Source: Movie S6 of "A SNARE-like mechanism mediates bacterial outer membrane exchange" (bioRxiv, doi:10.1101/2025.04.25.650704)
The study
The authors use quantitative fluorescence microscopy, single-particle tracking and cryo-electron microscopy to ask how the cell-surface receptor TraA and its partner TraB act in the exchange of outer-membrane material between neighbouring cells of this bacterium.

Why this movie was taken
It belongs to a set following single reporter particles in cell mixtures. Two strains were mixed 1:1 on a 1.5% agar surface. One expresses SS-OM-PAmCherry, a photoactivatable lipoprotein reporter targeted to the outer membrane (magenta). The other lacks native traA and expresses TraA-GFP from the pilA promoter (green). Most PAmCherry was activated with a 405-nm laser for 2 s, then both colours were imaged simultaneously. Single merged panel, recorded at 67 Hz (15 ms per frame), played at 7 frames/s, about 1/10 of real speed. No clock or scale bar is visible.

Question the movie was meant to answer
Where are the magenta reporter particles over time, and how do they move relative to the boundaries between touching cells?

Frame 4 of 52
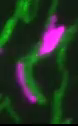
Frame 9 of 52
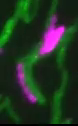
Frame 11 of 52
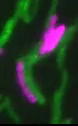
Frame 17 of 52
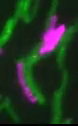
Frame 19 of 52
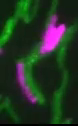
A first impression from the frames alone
Reporter spots appear one at a time on the partner, moving out from the donor tip to the bend and back. Seen: a spot stands just outside the donor tip (frames 4-18), a weak one lies farther out (19-24), a clear one is at the bend (26-39), one lies between these sites (40-46), and one is beside the tip (49-51). At most one strong spot is visible outside the donors at any time. Inference: one PAmCherry lipoprotein may explore the partner's outer membrane and come back to the donor contact, which would make transfer two-way diffusion rather than one-way delivery. No crossing is resolved, and two or more emitters taking turns also fit.

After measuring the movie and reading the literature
Reporter spot's out-and-back trip is already published
In one movie a glowing spot leaves a group of bacteria, travels along its green neighbours and ends beside the group, an event the paper already shows as one particle crossing three cell boundaries, although the compressed movie cannot prove that it is one particle throughout.

Myxococcus cells share outer-membrane proteins with kin through TraA/TraB contacts. The first reader noticed a reporter spot leaving the tip of a saturated donor cluster, reaching a bend on the TraA-GFP partner and coming back, and suggested two-way diffusion of one lipoprotein.

Three tests that this inference needs cannot be run on this file: single-step bleaching in raw data, registered cell outlines, and a mixture without TraA. So one particle, its cell at each moment, and TraA dependence are all untested here.

What is seen is one event in one movie. The spot travels 10 px, about 1.6 um, from start to bend. It exceeds the strongest green-cell texture in 8 of 9 frames tested; the exception, f22, is supported by the cleaner printed panel. Green bleed-through is excluded because the spot is strongest while green is blank, and the field does not drift. Compression distorts timing: all three steps of at least 3 px fall on picture refreshes, although 9 of 13 steps of at least 0.8 px do not. Pauses should not be read as binding.

The event is already published. All ten spot panels of Fig. 5B match the movie in order, to 0.85 px. The authors call it serial transfer across three cell boundaries and separately report six particles that returned to donors. Their outlines end in a different magenta cell from the start, so 'back to the donor contact' is only partly right. Bidirectional and serial transfer were also known from bulk imaging and toxin assays.

One loose end remains, in this one trajectory. At the paper's D of 0.21 um2/s, the last labelled 75-ms step, about 1.1 um, has p about 6e-9, and the other eight together p about 4e-6, or 7e-3 with generous localisation error. A D near 1 um2/s would fit, and FRAP once gave 2.3 um2/s for another outer-membrane fusion. I first thought the 320-nm linking limit might hide fast diffusion generally. A simulation went against that: true D of 1 or 2.3 would still read 0.6-0.8, and Fig. 4B matches about 0.2. An identity switch near f48, one unusually fast particle, or wrong time labels remain. Panel positions were read by hand and the authors chose this track as an example, so this is a check to make on raw data rather than a finding.

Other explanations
1. Two or more emitters, at least one identity switch, most likely at the last jump (about 30%). For: no clear spot at f48, then a spot 1.1 um (figure) or 1.25 um (movie) away. At D = 0.21 um2/s over 75 ms that step has p about 6e-9; the other eight together p about 4e-6; with 0.1 um localisation error 9e-6 and 7e-3. Against: a particle with D near 1 um2/s fits all steps (p = 0.37), and the earlier part of the track is orderly.
2. This particle diffuses faster than the mean (overlaps the best explanation). For: FRAP gave 2.3 +/- 0.5 um2/s for OM-sfGFP (PMC3721248). Against: I simulated the paper's 320-nm linking limit. True D of 1 or 2.3 is read as 0.62 or 0.77, not 0.2, with first MSD points 0.038-0.046 um2; D = 0.21 is read as 0.20 with 0.016. Fig. 4B shows about 0.013 for isolated cells. So linking truncation alone does not hide a uniformly fast population. Fig. 5D's first point, about 0.04, is higher but its later points are not. A fast minority was not simulated.
3. Time labels wrong (about 10-15%): Methods-type text equates 4-12 frames with 0.4-1.2 s despite 15-ms frames. A longer true interval would shrink the excess. Not decidable from the file.
4. Pure compression artefact: excluded by Fig. 5B (<2%).
5. GFP bleed-through: rejected; spot strongest, 76-100 grey levels above surround, with green blank.
6. Drift: rejected.

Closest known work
Nearest: PMC12045341 (opened), earlier version of the source, same event and same reading; nothing in the observation is left as new.
PMC3721248 (opened): live OM protein and lipid-dye transfer, dye reaching a third cell, OM-sfGFP D = 2.3 um2/s; bulk fluorescence, not single particles.
PMC6626042 (opened): TraA-dependent bidirectional transfer of SSOM-GFP and SSOM-mCherry; cell populations, not paths.
PMC5562445 (opened): serial transfer of SitA toxin through intermediary cells; competition assays and hours-scale imaging.
PMC5907143 (not opened; abstract): linking errors when molecules move fast for their density; general method.
Left over: only the mismatch between this one track's steps and the paper's mean D.

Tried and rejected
GFP bleed-through (rejected by blank-green frames). Drift (rejected by registration). Linking-limit bias as the reason for the low population D: simulated and not supported, against my first draft. 'The spot's jumps are codec refreshes' as a general statement: narrowed, since 9 of 13 steps >=0.8 px are off-refresh. Counting independent camera images from donor texture: undecidable. Brightness as an emitter count: peaks of 31-100 follow compression and the blank green, so unusable. Lane offset for the recipient-recipient crossing: 0.5 px, unresolved. Size of the drawn Fig. 5B path against the panels: vertices do not map cleanly, so nothing claimed.

